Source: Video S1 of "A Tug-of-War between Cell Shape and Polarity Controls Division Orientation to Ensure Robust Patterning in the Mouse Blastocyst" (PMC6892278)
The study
The authors film living mouse pre-implantation embryos and study how cell shape and cell polarity relate to the orientation of cell division, and how cells come to lie inside or outside the embryo. Outside cells carry an apical domain, a polarized region on their contact-free surface.

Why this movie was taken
It is part of the description of normal, unmanipulated embryos at the 16- to 32-cell division. The embryo expresses Pard6b-GFP (green, used to follow the apical domain) and mT (red, plasma membrane), imaged live by confocal microscopy at 37°C and 5% CO2. Single panel. The printed clock runs from -60 to 10, with time 0 at cytokinesis; the unit is not printed but is taken to be minutes, and eight frames over this range suggest about 10 min per frame. The matching figure gives a 10 µm scale bar; it is unsure whether this applies to the bar in the movie.

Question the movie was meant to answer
When an outside cell divides at this stage, how is the Pard6b-GFP signal of its apical domain distributed between the two daughter cells?

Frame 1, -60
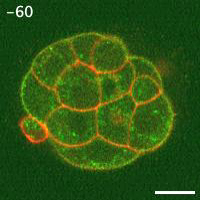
This compacted mouse morula is sorting its cells into two populations: outside cells, which have a contact-free surface, and inside cells, enclosed by neighbours. In outside cells, Pard6b joins aPKC and other polarity proteins in a cortical apical domain facing the medium, while E-cadherin adhesion holds the cell-cell contacts. From other work, the apical domain favours trophectoderm fate, partly by limiting Hippo signalling, while cells without one tend toward the inner cell mass. Division therefore matters: depending on spindle angle, and on whether the domain persists through mitosis, the daughters could share it, one could take most of it, or both might have to rebuild it. The movie follows Pard6b-GFP through such a division.

An hour before cytokinesis, polarity is established. Pard6b-GFP lines the embryo's exposed surfaces, while contacts carry mainly mT, whose brightness there partly reflects two apposed membranes. The large outside cell in the close-up has a Pard6b-rich cortex strongest along the middle of its exposed surface and weaker toward its lower junction. It shows no furrow, and is probably in late interphase. Central cells lack a comparable cortical band, although one optical section cannot prove they are fully enclosed. The small, mT-bright body at the embryo's edge is probably a polar body.

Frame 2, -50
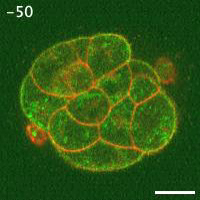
The inside of this morula is being rearranged while its outside cells keep their polarity. The large, round central cell seen ten minutes ago has been replaced by two smaller profiles separated by mT-lined membrane. It has probably divided: its round shape would fit mitotic rounding, and ten minutes is long enough for cytokinesis. A shift in optical plane could also bring different cells into view. The second small body now clearer at the embryo's edge, probably another polar body, shows that the plane or embryo did move, so lineage is uncertain.

The lower of the two has more Pard6b-GFP toward one side, but this lies largely inside the cell and faces neighbours, so it is not evidence of an apical domain.

Pard6b still lines the exposed surfaces of the outside cells, none of which shows a clear furrow. Their apical domains are therefore still in place before the division timed at zero.

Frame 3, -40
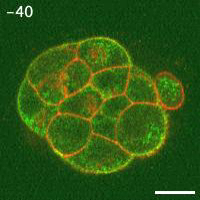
The large outside cell beside the bigger polar body is rounding up while keeping its apical domain. Its inner border, nearly straight ten minutes ago, now bows into the neighbouring cell, which looks squeezed into a narrower profile. This would fit entry into mitosis, when actomyosin tension and internal pressure typically rise together. The outside cell next to the smaller polar body's earlier position also looks rounder, so the cell that will divide is not yet certain. The focal plane has shifted again, with one polar body sharpening and the other disappearing, and this could exaggerate both changes.

Pard6b still lines the rounded cell's exposed cortex, while contacts remain mainly mT-rich, so rounding has not erased polarity. Granular Pard6b-GFP inside the cell is now gathered beneath the exposed side; whether it supplies the cortex or comes from it is unclear. The polar body's cortex, by contrast, is mT-rich with little Pard6b despite being exposed, so a free surface alone does not guarantee an apical domain.

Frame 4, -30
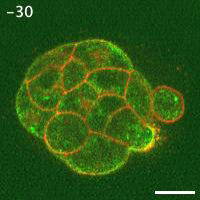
The large outside cell next to the polar body seems to be contracting its exposed surface and gathering its apical domain into a compact cap. The span between its outer junctions is about half what it was, and the cap bulges outward while the cell tapers toward it. Pard6b-GFP and mT both brighten there, and mT-rich membrane looks rough just outside. This fits the same apical cortex and membrane crowding into folds or protrusions, perhaps under actomyosin tension, more than new Pard6b recruitment alone. A deeper or shallower section through the cell could also shrink its profile, and the central cells have changed outline too.

My earlier mitotic-rounding reading of this cell is weakened, since its side contacts are now nearly straight. The round outside cell on the other side of the lowest outside cell stays round, making it a candidate for mitosis. Neither shows a furrow. The cap shows that this cell's polarity persists; whether it precedes division or internalisation remains open.

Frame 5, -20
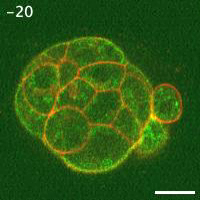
The outside cell with the contracted apical cap now appears as two parts in this plane, which would fit either a division roughly parallel to the embryo surface or an apical fragment pinching away. Outside a continuous boundary bright in Pard6b and mT lies granular cytoplasm with about twice the Pard6b of the small wedge-shaped profile left inward. The matching granules suggest the outer part is the earlier bulge. A cell that rounded at -40 and then elongated toward the medium may have divided with its spindle pointing outward, leaving most Pard6b in an outer daughter. Blebbing is also possible, or the parts may still join above or below the section. The blurred outer edge and reshaped central cells point to a plane shift, so neither reading is secure, and part of the boundary's brightness could come from two apposed membranes.

The lowest outside cell has deepened from a shallow crescent at -60 into a dome, about half again as deep, pushing its inner border inward as a cell rounding for mitosis would. Pard6b still lines its exposed surface, with ring-like profiles just beneath it, perhaps vesicles or infolded apical membrane. The round outside cell beside it stays round. Neither shows a furrow, so both are mitotic candidates.

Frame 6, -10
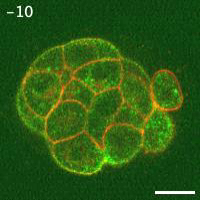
The lowest outside cell is dividing, and its cleavage furrow is splitting the apical domain between two daughters that both keep exposed surface. Membrane has pinched in from the medium side and from the inner, mT-rich side, leaving a short bridge between two rounded lobes. A central cell now reaches into the inner cleft. The furrow cuts across the exposed surface, so the spindle probably lay roughly parallel to it.

Pard6b-GFP stays on both lobes' exposed cortex, so the domain has not vanished during division, and it is brightest at the furrow. Apical cortex drawn in and folded by the actomyosin ring could explain this, but Pard6b outshines mT there, so local concentration is also possible. One lobe has a longer, more continuous Pard6b band, though one section cannot establish unequal inheritance.

Of the two candidates, the deepened cell is the one seen to cleave. The round cell has become smaller and flatter against it without a furrow; it may have been pressed, or may have divided out of this plane. The granular outer piece now meets its neighbours along a broad mT-rich contact carrying less Pard6b than at -20, making an outside cell, possibly the outer daughter of a division, more likely than a shed fragment.

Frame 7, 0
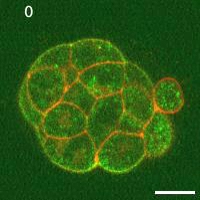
The dividing outside cell has now separated into two daughters, at least in this section, and both have inherited part of the apical domain. The narrow bridge is gone, replaced by a short mT-rich contact where their membranes meet, with the central cell still wedged above it. Each daughter is broadly exposed, with Pard6b-GFP running as a nearly continuous band over its free surface.

The intense Pard6b spot at the furrow has begun to disperse: it is somewhat dimmer and now flanks the new junction, but stays clearly brighter than the rest of either band, while mT has become the stronger signal in the contact itself. If the ring drew in apical cortex, that cortex may be starting to relax back over both daughters. Some Pard6b-GFP lies just inside the cortex of the daughter nearer the polar body, perhaps internalised furrow membrane. That daughter's band, patchy before, now nearly matches its sister's, which weakens my hint of unequal inheritance.

The round neighbour still has no furrow and now lies beneath a thin Pard6b-lined strip, so my calling it an outside cell is doubtful.

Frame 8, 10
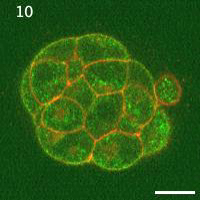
The two daughters are building a longer contact with each other, and each keeps its share of the apical domain. The short mT-rich contact left by cytokinesis now extends inward, and the central cell that had wedged between them has withdrawn to a blunt corner above it. Adhesion between the sisters, probably through E-cadherin, and relaxation of the rounded cortex could both drive this, though a small plane shift may contribute. The mT-rich spot near the contact's outer end may be midbody remnant or folded membrane.

Pard6b-GFP still lines both free surfaces, while its enrichment beside the junction has faded further and the new contact stays mainly mT-rich. This supports a transient furrow accumulation, with polarity kept at the free surface rather than spreading along the sister contact. In this section, the domain was partitioned to both daughters and both remain outside; equal amounts or lasting fates cannot be judged.

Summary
This compacted morula sorts cells by position and polarity: outside cells keep a Pard6b-rich apical domain on their free surface, while mT-rich contacts bind neighbours. From other work, this domain favours trophectoderm fate, so how it passes through division matters. From -60 to -20 Pard6b lined the exposed surfaces while cells changed shape and the focal plane shifted. The lowest outside cell, a shallow crescent at -60, became a dome about half again as deep by -20 without losing its apical Pard6b. At -10 a furrow cut across its free surface, probably with the spindle roughly parallel to that surface, and Pard6b was brightest at the furrow. By 0 two exposed daughters had formed, both Pard6b-lined. By 10 their mutual contact had lengthened and stayed mT-rich, the furrow enrichment had largely faded, and a central cell that had wedged between them had withdrawn. Two other outside cells that rounded up earlier showed no furrow in this section; either may have divided out of plane.

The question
The apical domain is present in every frame through this division and is split between both daughters, which both remain outside. The cell's exposed surface is Pard6b-lined at -20, the furrow bisects that surface at -10, and each daughter carries a Pard6b band at 0 and 10. One band looked shorter and patchier at -10, but by 10 the two were equally bright and similar in length in this section. In tracked embryos, divisions at this stage are biased toward such symmetric orientations [PMC4034423]. The movie answers this clearly for sharing in this one cell, but only partly for the general question: a single shifting section cannot measure equal inheritance, ten-minute gaps could hide brief loss and recovery, and one division cannot show how outside cells divide when the furrow runs parallel to the surface, although the cell beside the polar body may be such a case.

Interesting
Pard6b concentrates at the furrow at -10, outshining mT, is still raised beside the new junction at 0, and largely disperses by 10. The contractile ring may gather apical cortex, or recruit Pard6b. I am confident of the accumulation, unsure of the cause. Fast volumetric imaging with a myosin reporter, and photobleaching at the furrow, would separate these.

Ring-like Pard6b profiles lie beneath the apical cortex at -20, just before furrowing, and are not evident at -10. They could be endocytic vesicles or infolded membrane, perhaps a store used in division. Confidence is low to moderate; endosome markers, a membrane dye applied from the medium and electron microscopy would test it.

The outside cell beside the polar body rounded at -40, contracted its exposed surface into a bright cap at -30, and from -20 appears as a granular, Pard6b-rich outer piece over a small Pard6b-poor inner wedge; Pard6b on the boundary between them then fades to contact-like levels. This would fit a division that left most Pard6b in the outer daughter, but also apical constriction with a shed fragment, or neighbouring cells coming into the section. Confidence is low to moderate; full z-stacks with nuclear and aPKC labels would decide.

